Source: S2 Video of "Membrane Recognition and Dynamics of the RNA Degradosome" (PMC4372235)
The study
The authors tag RNase E, the central enzyme of the RNA degradosome (a multienzyme mRNA-degrading complex), with fluorescent protein in Escherichia coli. They use light microscopy and molecular dynamics simulations to study where it is in the cell and how it associates with the inner membrane, to which earlier work had localized it.

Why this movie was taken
It is the source video for kymograms (intensity along a cell's long and short axes over time). The cells are E. coli strain KSL2000/pVK207, in which RNase E-YFP from a low-copy plasmid replaces the deleted chromosomal gene. Grey level is YFP signal. TIRF microscopy excites only a thin layer next to the coverslip. Left panel: live cells; right panel: cells fixed with formaldehyde. Cells were grown in LB at 30°C to mid-log phase and imaged on agarose at room temperature. Recorded at 30 frames per second for about 3 s; the file plays at half speed. No clock or scale bar is visible.

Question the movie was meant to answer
How is the RNase E-YFP signal distributed near the cell surface, and what does it do over time in live compared with fixed cells?

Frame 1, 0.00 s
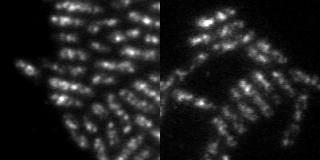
RNase E makes the first cut in most *E. coli* mRNA decay. From other work, it is a tetramer whose catalytic halves cleave RNA, while its long, disordered C-terminal arms carry the degradosome partners (the helicase RhlB, enolase and the exonuclease PNPase) and an amphipathic helix that inserts into the inner membrane's cytoplasmic leaflet. Such an anchor should let the enzyme slide along the membrane while keeping it apart from the nucleoid, so transcripts would have to reach it. Here, RNase E-YFP is the cell's only RNase E, so the signal reports the working pool.

At this moment, RNase E is unevenly spread beneath the envelope: most live cells carry several bright patches along their length, joined by dimmer signal, and some have one dominant focus. TIRF favours the coverslip-facing surface, but its excited layer also includes some cytoplasm, so the frame alone does not prove membrane attachment. Fixed cells are similarly patchy, so clustering at an instant does not distinguish the two states. The patches could be lasting assemblies, perhaps gathered on RNA, or chance crowding of mobile enzymes. The test is time: formaldehyde crosslinking should hold the pattern in place, whereas membrane-bound but mobile RNase E should rearrange within fractions of a second.

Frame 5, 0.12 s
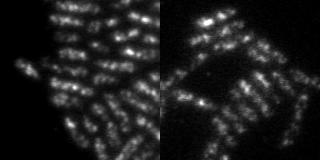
Live cells are redistributing RNase E within about a tenth of a second, while the cells themselves stay put. One strong focus at the colony's edge spreads into a dim, broad patch over three or four frames, and another cell's focus evens out along its length. Meanwhile a neighbouring cell's patch near one end brightens, so bleaching alone cannot explain the changes. A few foci hold their place throughout, so lifetimes vary.

Fixed cells keep nearly the same patches, with only mild flicker. Noise and YFP blinking should affect both states, so most of the live rearrangement is probably real movement that crosslinking stops. This weakens the lasting-assembly reading for many patches, which look more like brief crowding of mobile enzyme. Sliding along the membrane would fit, but exchange with enzyme outside the TIRF layer could also contribute. The persistent foci might be held longer by RNA or partners, though nothing here shows either.

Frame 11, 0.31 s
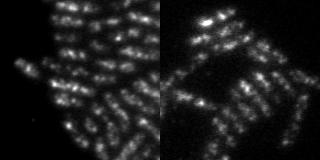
RNase E keeps regrouping in the live cells, and this interval shows foci forming as well as dispersing. In one cell in the lower part of the live colony, a patch sharpens into a bright focus by about 0.2 s and then dims and broadens over the next few frames. In another, higher up, a strong focus gives way to several weaker patches along the cell. This rise and fall within a fifth of a second, in unmoving cells, fits local crowding of mobile enzyme better than one-way loss by bleaching.

Not every focus is so brief: one mid-cell focus and another near a cell end stay almost in place. Either the same molecules are held there, perhaps by RNA or partners, or newcomers replace those leaving; total intensity cannot separate these.

Fixed cells still hold their patches, with only slight flicker, strengthening the view that crosslinking stops the motion. Whether it is purely sliding along the membrane remains open.

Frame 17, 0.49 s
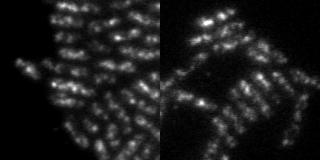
RNase E keeps forming and losing local concentrations in the live cells. In one mid-colony cell, two foci stand out at about 0.34 s, then fade into a nearly even band along the cell by 0.46 s. At the colony's edge, another cell's focus near one end also dims and spreads. Over the same interval, a cell deeper in the colony gathers signal into a bright, elongated patch that lasts to the end, and a long edge cell builds a sharp focus at one end by 0.40 s. In this interval the patches seem to dissolve and re-form in place rather than travel as intact bodies. Small, chance excesses of independently moving enzymes would do this, but so would brief gathering on RNA: in other work, membrane-bound RNase E puncta are short-lived and disperse when transcription is stopped (PMC8546579).

One compact focus fits chance crowding less well: it dips near 0.40 s but recovers in the same spot. RNase E there is probably held or steadily replenished, perhaps at a cluster of RNA substrate.

The fixed cells keep their main patches, so the live turnover still exceeds what blinking and noise produce.

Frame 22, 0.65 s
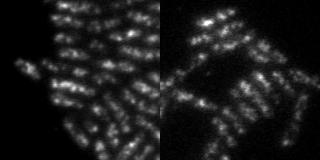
RNase E concentrations about a cell width apart rise and fall in opposite directions within 0.15 s, and different parts of the same colony gain and lose enzyme independently. In the upper part of the live colony, a compact focus holds until about 0.53 s, then weakens stepwise while the patch next to it along the same axis strengthens and is clearly the brighter by 0.65 s. No body of signal crosses the gap, so transfer of enzyme between the two is not shown, and separate loss and gain, including exchange with enzyme outside the TIRF layer, is equally possible.

In mid-colony, one cell's band draws into a compact focus from about 0.53 s and keeps it. Nearby, a cell with a fairly even band gains a mid-cell focus at about 0.59 s, which is already fading by 0.65 s. In the long, bright cell near the colony's edge, separate spots toward one end blend into a continuous stretch. Such merging suggests there are no fixed boundaries around the patches.

In the fixed cells, the brightest foci flicker but stay in place, so crosslinked enzyme does not show these shifts.

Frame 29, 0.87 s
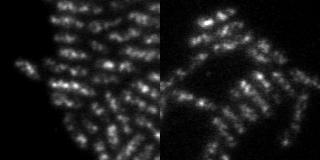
RNase E concentrations in neighbouring live cells are following different time courses, so local crowding has no single lifetime. The upper-colony patch that had strengthened by 0.65 s fluctuates but is still bright at 0.77 s, then collapses into a weak, nearly even band by 0.84 s. In a cell deeper in the colony, a broad patch first loosens into several faint spots, then gathers into a sharp focus at 0.87 s. That regrowth is hard to explain by bleaching and fits mobile enzyme crowding again, by chance or on RNA.

By contrast, a compact mid-colony focus stays bright and in place for the whole 0.22 s, while the diffuse signal beside it along the same axis condenses into a separate patch from about 0.80 s. Enzyme in the stable focus may be retained, perhaps on RNA, or continually replaced; the gap between the two might be a division site, but no septum is visible.

Fixed cells keep their main foci with only flicker, so these larger live changes still point to RNase E mobility.

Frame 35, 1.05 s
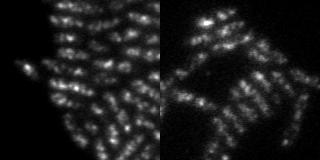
RNase E is still gathering and dispersing in the live cells, though the strongest foci stay put. The sharp focus deep in the colony at 0.87 s has spread along its cell by 0.96 s, so it lasted under about a tenth of a second. Lower down, a broad, elongated patch draws into a focus by 0.99 s, then separates into weaker spots, while a neighbouring cell builds a compact focus by 1.05 s. Gain and loss again differ from cell to cell, as expected of mobile enzyme crowding locally, whether by chance or on RNA.

In the long, bright cell at the colony's edge, one focus strengthens from about 0.90 s into one of the colony's brightest spots and holds to 1.05 s. The stable mid-colony focus dims slightly at 0.93 s, recovers by 0.99 s and becomes oblique rather than compact. A dip of that size is within the flicker of fixed foci, so it does not show enzyme leaving; the change of outline hints at loose confinement rather than a rigid assembly. RNA could hold enzyme at such sites, but it is not labelled.

Fixed cells flicker but keep their patch layout, so crosslinking still blocks most of this reshaping.

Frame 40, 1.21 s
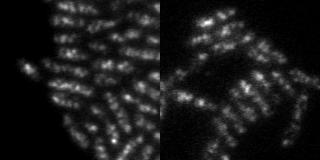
RNase E is spreading out in several live cells while concentrating in others, so the redistribution continues with no common direction. In the long, bright cell at the colony's edge, a focus that has kept nearly the same site since the first frame, for about 1.1 s, fades into a nearly continuous band by 1.14-1.21 s. Even a concentration that outlasts most of its neighbours is therefore not permanent. Higher in the colony, a compact patch elongates along its cell from about 1.11 s, as if enzyme there were free to move along the axis. Lower down, an extended patch contracts into a compact, bright spot by 1.18-1.21 s, which bleaching alone would not produce.

The long-lived mid-colony focus dims by about a fifth near 1.11 s, peaks again at 1.18 s and then broadens. Fixed foci flicker by similar amounts, so these swings do not show exchange by themselves. Its neighbour briefly shows a dim centre, but this is too short-lived and close to the resolution limit to call a ring.

Fixed cells keep their main foci despite flicker, so crosslinking still suppresses the larger changes.

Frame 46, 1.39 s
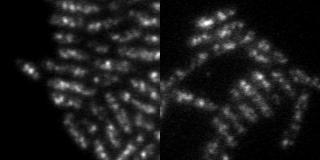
RNase E is concentrating and dispersing side by side. The long-lived mid-colony focus tightens from a broad patch into a compact spot, peaking around 1.30-1.33 s, while the patch next to it along the same axis loosens into diffuse signal. If both lie in one cell, enzyme could have passed between them, but the signal shows no transfer, and separate exchange would look the same. The focus has now broadened and sharpened again at nearly the same site, which favours a place that repeatedly retains or recruits enzyme, perhaps on RNA, over a rigid body.

Other cells show briefer crowding: a sharp spot low in the colony loses its edge at 1.24 s and fades over the next tenth of a second, whereas an even band higher up gathers toward one end by 1.36-1.39 s. A cell at the colony's edge also builds a strong focus near its pole from 1.33 s, so signal is still being gained locally despite any bleaching.

Fixed cells keep their main patches with only flicker, so crosslinked RNase E still does not regroup this way.

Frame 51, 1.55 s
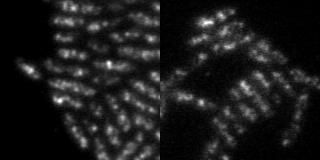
RNase E now shows confinement and free redistribution at the same time. The long-lived mid-colony focus stays compact and in place for the full 0.16 s, while the diffuse signal beside it draws into a narrow band that joins it by 1.55 s. A steady focus amid changing surroundings again suggests a site that retains or keeps recruiting enzyme, perhaps RNA. The bridging weakens my earlier idea of a division site in the gap, although blur could also join close patches.

Lower in the colony, a broad, even patch gathers into a focus by 1.52-1.55 s, while in a neighbouring cell a continuous band with a bright end breaks into separate spots. A compact focus near the colony's right side spreads along its cell within about two frames. Brief crowding of mobile enzyme, by chance or on RNA, could account for all three changes, and exchange out of the TIRF layer could contribute. The edge cell's polar focus strengthens further, so gain and loss still run together.

Fixed cells flicker but keep their main patches, as expected if crosslinking immobilizes RNase E.

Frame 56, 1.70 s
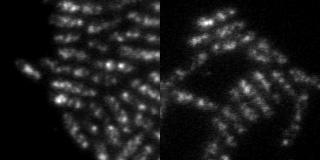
RNase E condenses beside the long-lived mid-colony focus. That focus briefly broadens at 1.58 s and recovers, while the adjoining band gathers into a second spot that outshines it at 1.67 s and nearly matches it by 1.70 s. Because the first focus is not lost, the second probably draws mainly on the diffuse enzyme around it, or on enzyme entering the TIRF layer. The dim gap has returned, so the bridging at 1.55 s was weaker evidence against a division site than I suggested.

Lower in the colony, a broad patch tightens by 1.61-1.67 s and loosens by 1.70 s. In a nearby cell, a band resolves into separate spots, its end spot fading as an inner one strengthens. These suit brief crowding of mobile enzyme. A small round focus nearby and the edge cell's polar focus stay in place, suggesting local retention or steady replacement.

Fixed cells flicker but keep their main patches.

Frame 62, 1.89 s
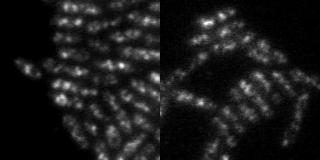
RNase E spreads out of several compact foci while gathering elsewhere. In the mid-colony pair, the long-lived focus loosens by 1.76 s and stays broad to 1.89 s, whereas the recently condensed spot beside it remains compact and becomes the brighter. The older site's hold on RNase E, whether through RNA or steady recruitment, is therefore loose, and a newly gathered concentration can itself last about two tenths of a second. Enzyme could have moved from one to the other, but no signal is seen crossing between them.

Deeper in the colony, one focus broadens by 1.79 s and opens into an arc around a dim centre by 1.86-1.89 s, and a nearby spot stretches along its cell from about 1.82 s. Such spreading is expected if mobile enzyme disperses beneath the envelope, though the arc is near the resolution limit and need not be a real ring. A patch at the colony's right side brightens to a peak at 1.86 s, so bleaching alone cannot explain the interval.

Fixed cells flicker but keep their main patches, as expected of crosslinked RNase E.

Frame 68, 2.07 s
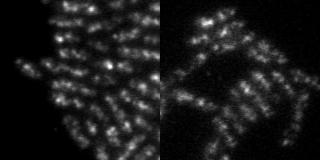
RNase E returns to its older site in the mid-colony pair. The newer spot weakens abruptly at 1.92 s, partly recovers by 1.98 s, then is diffuse by 2.04-2.07 s, while the loosened older focus tightens again and becomes the colony's most prominent spot. Enzyme may have passed between them, but no signal is seen crossing the dim gap, so separate loss and gain remain possible. Re-forming at nearly the same place favours a site that repeatedly captures RNase E. Each molecule need not stay long: tracking in other work suggests that single RNase E-mRNA contacts are very brief (PMC12594526), so a lasting focus could be a place, such as a polyribosome, that many molecules visit in turn.

At the colony's edge, one cell's two foci blend into a nearly even band from about 1.95 s, while the next cell gathers RNase E toward its end by 2.07 s. Another patch peaks at 2.01 s and has faded again by 2.07 s. Such opposite changes side by side need mobile enzyme, not bleaching alone.

Fixed cells flicker but largely keep their patch layout, so crosslinking still prevents these exchanges of dominance.

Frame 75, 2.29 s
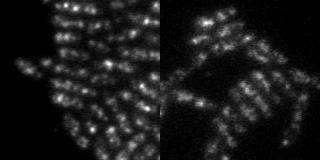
RNase E keeps moving between concentrated and spread-out states, and the balance can tip along a single cell in about a frame. In a cell near the colony's right side, one elongated patch resolves into two spots by 2.23-2.26 s, and the spot farther along the axis becomes dominant at 2.29 s. A small shift of mobile enzyme from the neighbouring spot would suffice, though entry into the TIRF layer or blinking could contribute.

Lower down, a focus disperses by 2.13 s and a fairly even band breaks into separate spots, while an edge cell's sharp focus spreads into two. The long-lived mid-colony focus, which had regained dominance by 2.07 s, wavers until about 2.23 s but stays in place and strengthens again by 2.29 s, about 1.7 s after it first formed. The small round focus lower down stays in place too. Some sites probably slow, capture or replenish RNase E, perhaps through RNA.

Fixed cells flicker but largely keep their patches.

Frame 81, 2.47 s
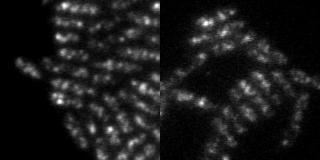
RNase E disperses from the colony's most prominent concentration. The long-lived mid-colony focus is still strong at 2.32 s, then weakens over the next few frames into a dim, extended band by 2.47 s. The patch beside it does not brighten in return, so enzyme has probably spread along the cell or left the TIRF layer, with bleaching perhaps contributing. This site had held a concentration for about 1.8 s, with one looser spell near 1.8 s, so its hold was long compared with most patches but still reversible.

Near the colony's right side, the end spot that had just become dominant evens out by about 2.38 s, and the signal is stronger farther inward by 2.47 s, so that bias was brief and reversible. The cell above it brightens to a peak near 2.35 s and then broadens in place. Lower down, the small round focus and its neighbour remain, suggesting slower exchange or replenishment there.

Fixed cells flicker but keep their main patches, so crosslinked RNase E does not disperse this way.

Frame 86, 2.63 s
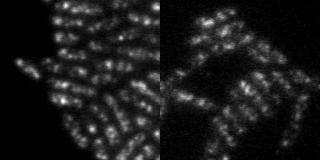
RNase E spreads along the cell axis in the lower colony, briefly linking places that had been separate concentrations. One loose cluster splits into two compact spots at about 2.54 s, then its signal extends toward a patch farther along the same axis, and by 2.60-2.63 s the two form one narrow band with a shallow dip between them. Mobile enzyme in one cell could even out this way, several molecules each moving a little, but the dip never quite fills, so two cells lying end to end and blurred together would look the same.

Beside it, a bright focus loosens into a broad patch by 2.60 s, and near the colony's right side another stretches toward its cell's end. The small round focus still holds, so retention or replenishment there remains likely. In mid-colony, RNase E gathers again at the site that had dispersed by 2.47 s, forming a compact patch by 2.60 s. This second return favours a place that attracts enzyme over repeated chance.

In fixed cells one bright focus dims, probably through bleaching or blinking, but the patch layout is largely kept.

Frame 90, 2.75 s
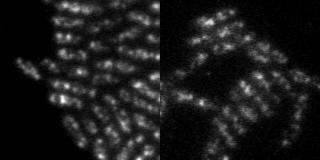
RNase E is released from a site where it had seemed to be held. The small round focus low in the colony, traceable at varying strength since about 1.2 s, weakens from 2.66 s and by 2.75 s is a dim patch spread along its cell. Whatever retained or replenished enzyme there, perhaps RNA, therefore lasted about 1.5 s and let go within about 0.1 s. Bleaching may add to the loss but would not spread the signal.

The narrow band beside it separates again within a frame or two, and a dim gap persists to 2.75 s. The link was too brief to show whether its two ends belong to one cell.

Near the colony's right side, an elongated patch tightens into a focus by 2.72 s while signal persists farther along the axis, so gathering continues alongside dispersal. The edge cell's bright focus broadens at 2.69 s and sharpens again by 2.75 s.

Fixed cells flicker but keep their main patches.

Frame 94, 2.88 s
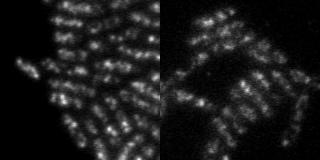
RNase E gathers into new foci in several live cells even at the end of nearly 3 s of illumination, so the mobile pool is still regrouping. Low in the colony, an elongated patch breaks up at 2.78-2.81 s and condenses into a compact focus by 2.85 s. The patch beside it loosens into two spots, then re-forms one dominant focus by 2.88 s. In mid-colony, the long-used site brightens once more to a peak at 2.85 s, and a diffuse band in the cell below it draws into a small focus. Bleaching alone cannot produce these gains; mobile enzyme crowding can, by chance or on RNA, with entry into the TIRF layer possibly contributing.

Dispersal runs alongside: a lower patch near the colony's right side fades into weak spots, and an edge cell's two foci higher up blend into one broad patch by 2.81 s.

Fixed cells flicker but keep their main patches. Crosslinking therefore suppresses most of the regrouping throughout, although intensity alone still cannot separate sliding along the membrane from exchange with the cytoplasm.

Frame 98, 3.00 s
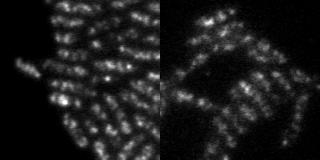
RNase E is still gathering into foci in the live cells as the recording ends. In mid-colony, a faint, oblique patch tightens steadily into a small bright spot by 3.00 s, and the cell above it condenses a spot near one end from 2.91 s. At the colony's edge, neighbouring foci in one cell merge into its brightest concentration by 2.97-3.00 s. These local gains after 3 s of illumination show that enough unbleached, mobile enzyme remains to regroup.

Lower down, the two foci prominent at 2.88 s last only until about 2.94-2.97 s: one broadens into a patch, and the other evens out with its neighbour into a short arc. Mobile enzyme crowding and dispersing, with some sites probably slowing it briefly, explains both directions.

In fixed cells, one focus dims in place, probably by bleaching or blinking, but the patches do not regroup. Crosslinking thus preserves a snapshot of a distribution that living cells keep remaking, although the path of the enzyme between patches remains unresolved.

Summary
RNase E starts most mRNA decay in *E. coli*; from other work, an amphipathic helix anchors it to the inner membrane, with about 93% of molecules membrane-bound (PMC12594526). A mobile anchored enzyme could meet transcripts anywhere along the envelope.

In the live cells RNase E was patchy from the first frame, but the pattern did not last. The fastest focus spread within about 0.1 s (0.00-0.12 s), while others condensed from diffuse signal (0.87 s; 1.52-1.55 s; 3.00 s). Neighbouring cells changed independently and stayed in place.

Most bright foci lasted longer, typically several tenths of a second to over 1 s. One in a long edge cell held from the first frame to about 1.11 s. A mid-colony focus formed at about 0.53 s, loosened at 1.76-1.89 s while the spot beside it dominated, regained dominance by 2.07 s, dispersed by 2.47 s and re-formed at the same site by 2.60 and 2.85 s. Turnover fits mobile enzyme, with slower exchange or repeated capture at some sites.

Fixed cells kept their main patches to 3.00 s, with flicker and steady dimming, as expected if crosslinking stops the enzyme moving.

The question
The movie answers the descriptive question clearly: RNase E-YFP forms uneven patches and foci near the surface, joined by dimmer signal. In live cells the pattern's correlation with itself falls to about 0.8 after 0.3 s and 0.6 after 3 s; in fixed cells it stays near 0.95 and 0.88. Comparing 0.00, 0.87, 1.55, 2.47 and 3.00 s shows this. Local gains rule out bleaching as the sole cause, and the fixed cells make noise or blinking an unlikely main one. Single-frame changes of about a fifth also occur in fixed foci, so only larger or longer live changes count as movement.

It answers the mechanism only partly. The TIRF layer includes cytoplasm and individual molecules are not followed, so sliding around the membrane cannot be separated from exchange through the cytoplasm, and without a scale bar no firm diffusion rate follows. Chance crowding is not established as the cause: in other work, stopping transcription or translation initiation disperses RNase E puncta, and the membrane helix alone spreads smoothly (PMC8546579), which points to polyribosomes as capture sites. RNA is not imaged here.

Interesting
1. Focus lifetimes differ widely, from about 0.1 s to over 1 s, and one site was reoccupied repeatedly. Such sites may capture RNase E on RNA or partners, molecules visiting in turn. Confidence in the difference is high, in the cause low. Single-molecule tracking with and without rifampicin, or with C-terminal truncations, would test it; simulated random diffusion would show how many long lifetimes chance predicts.

2. After a similar early loss, live cells stop dimming from about 0.7 s, whereas fixed cells lose nearly a tenth more by 3 s. This fits unbleached enzyme moving into the lit layer. Confidence is moderate, because focus or display scaling could differ between panels. Longer recordings at several light doses would test it.

3. An edge cell repeatedly concentrates signal near the same end (0.00, 1.55, 2.47 and 3.00 s), but not at 0.87 s, and its focus shifts inward by about a quarter of a cell width between 2.4 and 3.0 s. This could mark a favoured region, perhaps outside the nucleoid, or closer coverslip contact. Confidence is low from one cell. DNA and uniform membrane labels would test it.

4. Fixed cells look as patchy as live ones at one instant, so clusters in fixed cells need not be stable assemblies. Confidence is high for this caution, but whether fixation adds clustering is unknown. Imaging the same cells before and after formaldehyde, with a non-clustering membrane protein as control, would test it.

